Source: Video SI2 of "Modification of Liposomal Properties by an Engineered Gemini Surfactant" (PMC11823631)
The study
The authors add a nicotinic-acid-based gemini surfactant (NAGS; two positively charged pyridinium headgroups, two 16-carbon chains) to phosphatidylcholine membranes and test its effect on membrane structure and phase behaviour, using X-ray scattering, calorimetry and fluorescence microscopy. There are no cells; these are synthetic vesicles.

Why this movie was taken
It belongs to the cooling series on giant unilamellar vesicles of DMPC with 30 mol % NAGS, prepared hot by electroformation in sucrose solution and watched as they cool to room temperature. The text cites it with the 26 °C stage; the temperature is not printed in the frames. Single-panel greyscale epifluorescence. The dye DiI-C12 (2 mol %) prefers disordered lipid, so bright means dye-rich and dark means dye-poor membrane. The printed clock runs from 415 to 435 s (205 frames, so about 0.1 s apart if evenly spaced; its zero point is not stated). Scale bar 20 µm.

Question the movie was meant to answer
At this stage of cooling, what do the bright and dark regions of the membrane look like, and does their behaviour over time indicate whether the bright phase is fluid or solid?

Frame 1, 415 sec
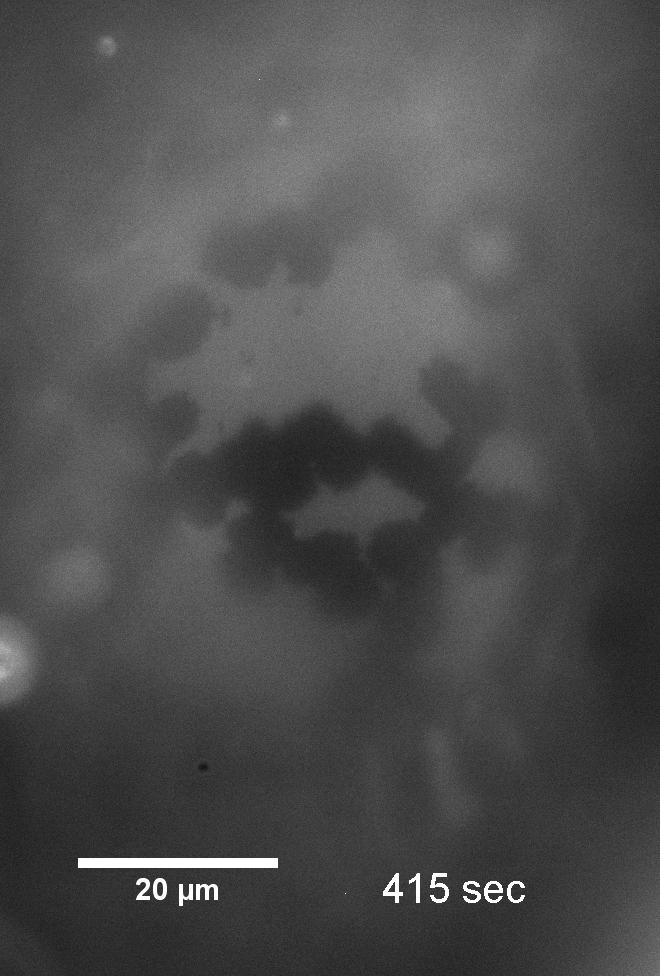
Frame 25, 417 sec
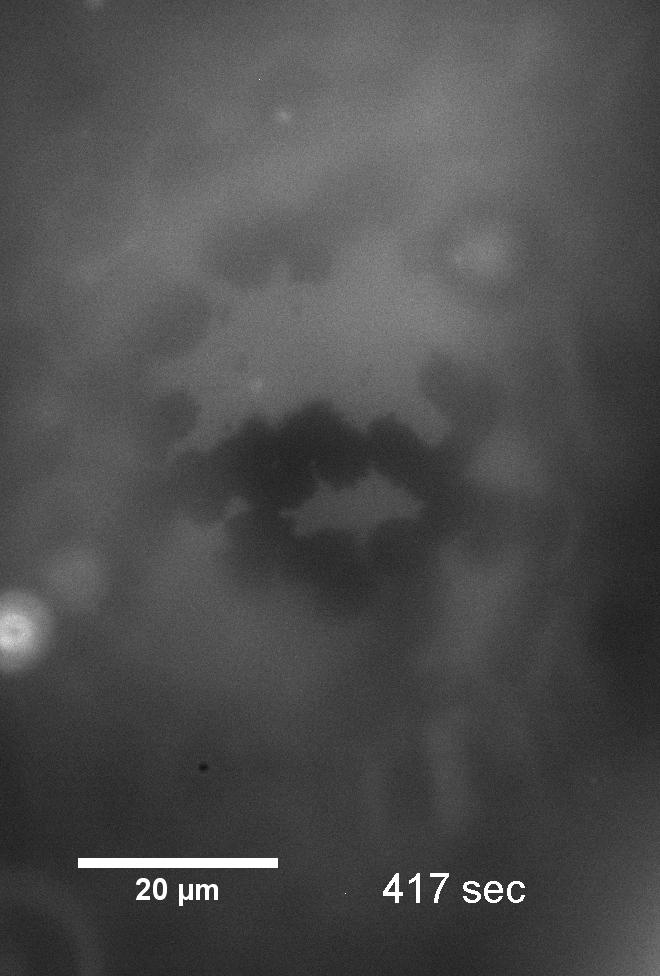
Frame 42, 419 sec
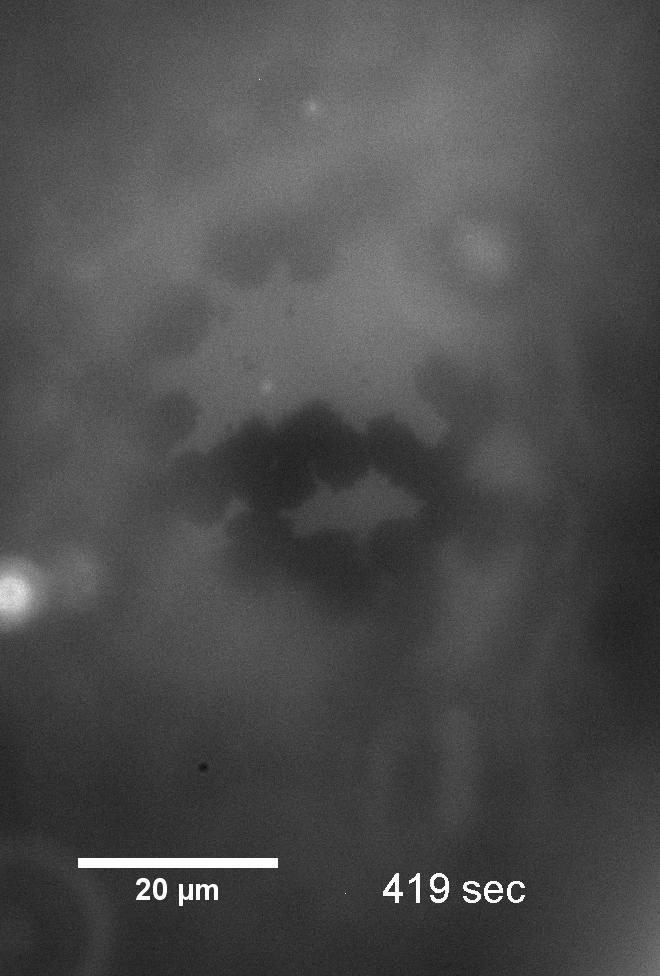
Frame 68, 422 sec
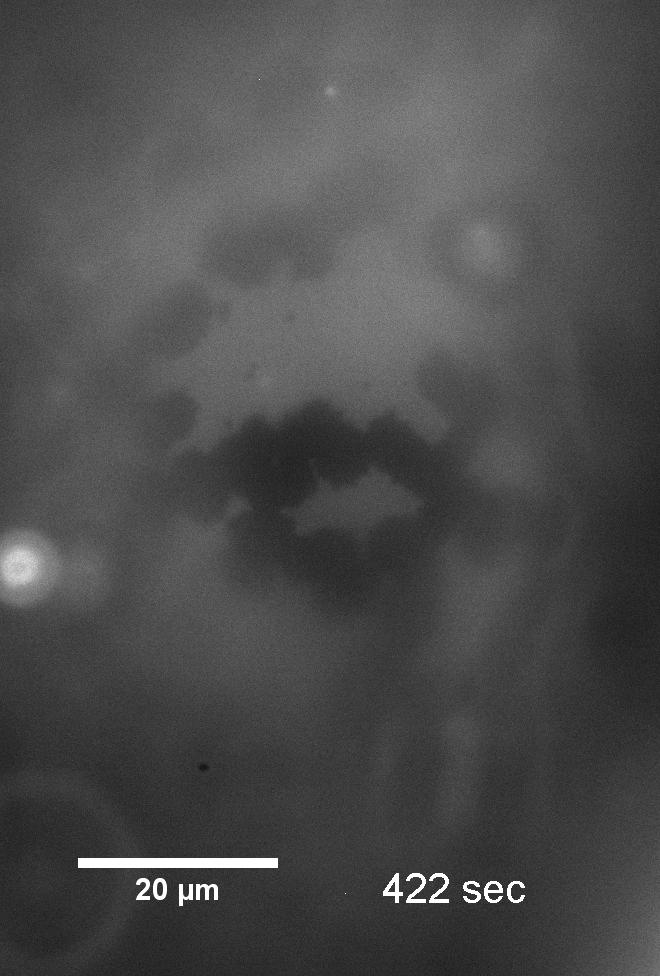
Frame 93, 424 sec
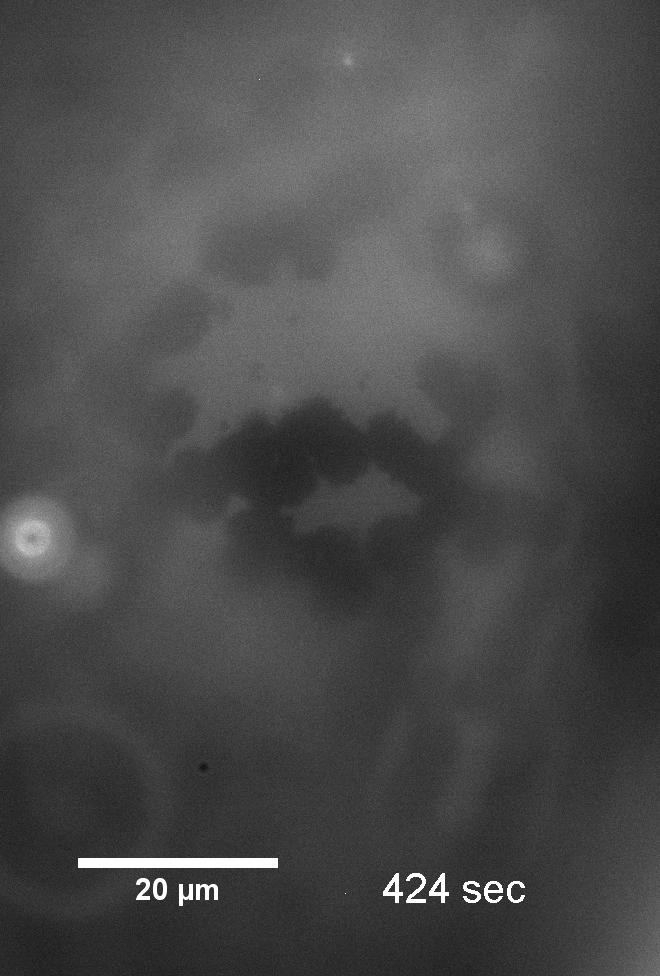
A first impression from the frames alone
Small dye-poor patches touch and gather into a loose group without fusing or growing. Seen: the two members of a pair stay about 1 µm apart for 20 s. The single speck closes on them, most clearly between 430 and 432 s, so that by about 433 s the specks form a short chain, and no merging is seen. Known: two liquid domains of this size that touch in a fluid bilayer normally merge and round within a second or so. Inference: each speck is probably a small solid-like domain, and the group may be an early stage of the scalloped band, which itself looks like lobes that stuck without fusing. A short-range balance is possible, with dipolar or charge repulsion from cationic NAGS against line-tension or capillary attraction. Chance diffusion or local flow could explain the approach alone.

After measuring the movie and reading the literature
Two pairs of tiny membrane patches never merge
In one cooling artificial vesicle, two pairs of tiny dark membrane patches each stayed about one micrometre apart, centre to centre, without fusing; one of the pairs was seen coming together, loosening and closing again.

What is not tested comes first. Whether the specks are solid, what force holds them, and whether partners touch are all undecided here. What is measured is how two pairs and one single speck move in one vesicle for 20 s.

At about 26 °C the open bright membrane carries faint dark specks no wider than the optical blur. At 30 °C, in SI1, the same kind of region has none, although all 12 injected specks of similar contrast were found in the usable frames. This agrees with the authors' statement that they appear on cooling.

Both pairs (2 of 2) stay unmerged. The left pair keeps 0.99 µm with an SD of 0.059 µm while turning and wandering; a rigid synthetic pair fitted in the same movie gives 0.044 µm. The right pair starts 1.5-2.7 µm apart, closes to about 1.1 µm, reopens to about 1.5-1.6 µm, and recloses to 1.11 µm. Its separation wanders about twentyfold less after closing than before. Non-interacting hard-core partners stay this close in 0-1.6% of simulations. Steps of the groups are nearly uncorrelated, against shared flow.

Two parts of the first claim fail or weaken. The single speck approaches from 7.0 to about 1.5 µm, but steadily and without reaching the pair spacing. An approach below 1.6 µm by any of three objects has a 2% chance, but this is one event picked afterwards. 'Without growing' is not established: left-pair darkness and spacing creep upward while the right pair fades, perhaps from focus.

The best reading is gel-like specks that attract at short range and do not coalesce. Non-fusion is seen; solidity is inferred. If the specks are as dark as the band they are under 0.5 µm and a gap exists; if fainter, they may touch. The slightly wider spacing of the fainter right pair favours a gap; the left pair's joint creep favours contact.

The paper reports diffusing specks and argues gel from aggregation of larger domains; Fig 3G, Fig 4 and Scheme 2 show no pairs. Xin and Santore (PMC11358708) already describe non-touching associated solid domains of 1-10 µm with an attractive minimum and repulsive core. What remains is a smaller example in a cationic gemini-surfactant membrane: two pairs, one vesicle. Longer, sharper recordings with salt and tension varied would settle gap and force.

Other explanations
(1) Chance: for the single speck, P(reaching 1.5 µm) 1.7% and 2.05 µm 3% for one chosen speck; 2.1% for any approach below 1.6 µm among three objects. Low, but one event selected afterwards and unfinished; chance stays about 50% likely for the single, under 5% for both pairs staying together.
(2) Flow or drift: the large domains drift up to 12-15 px and band drift was subtracted. Step correlations between left pair, right pair and single are -0.09 to 0.25. Shared flow does not explain it; local flow is not excluded.
(3) One permanently joined flake: 10-15% for the left pair; excluded for the right pair, which starts apart.
(4) Overlap in projection: under 5%, because both pairs move jointly for 18-20 s.
(5) Slowly fusing liquid-ordered domains, held apart by bulging: about 10-15%; speck shape is unresolved.
(6) Electrostatic or dipolar repulsion versus membrane bending: untested, cannot be told apart here.

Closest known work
PMC11358708 (Xin and Santore 2024; opened in passages). Same: Brownian solid domains in fluid phospholipid GUVs form persistent, closely associated chains that appear not to touch; the authors infer an attractive minimum with a repulsive core, set by membrane bending and excess area, and cite earlier two-domain work at a fixed separation (not opened). Different: 1-10 µm domains, many vesicles, tension controlled. Left as new: specks of about 1 µm or less in a cationic gemini-surfactant membrane, with one recorded approach, reopening and reclosing, in one vesicle.
PMC11823631 (source; opened): same system, aggregation of larger gel-like domains, no pair analysis.
PMC11043355 and PMC5859178: seen only as search listings, solid or gel domains in GUVs.

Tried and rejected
Phase-correlation drift was noisy and was replaced by template matching on five regions. Comparing the averaged pair profile with two copies of the single speck could not test contact, because the single is broader and darker than the pair members. Edge fits for blur were scattered and several failed. The idea that the right pair binds for good was dropped after frames 39-55 showed reopening. Growth was not accepted. The first SI1 speck search used a bad region and was redone. Eight literature searches found no gemini-surfactant pairing study.

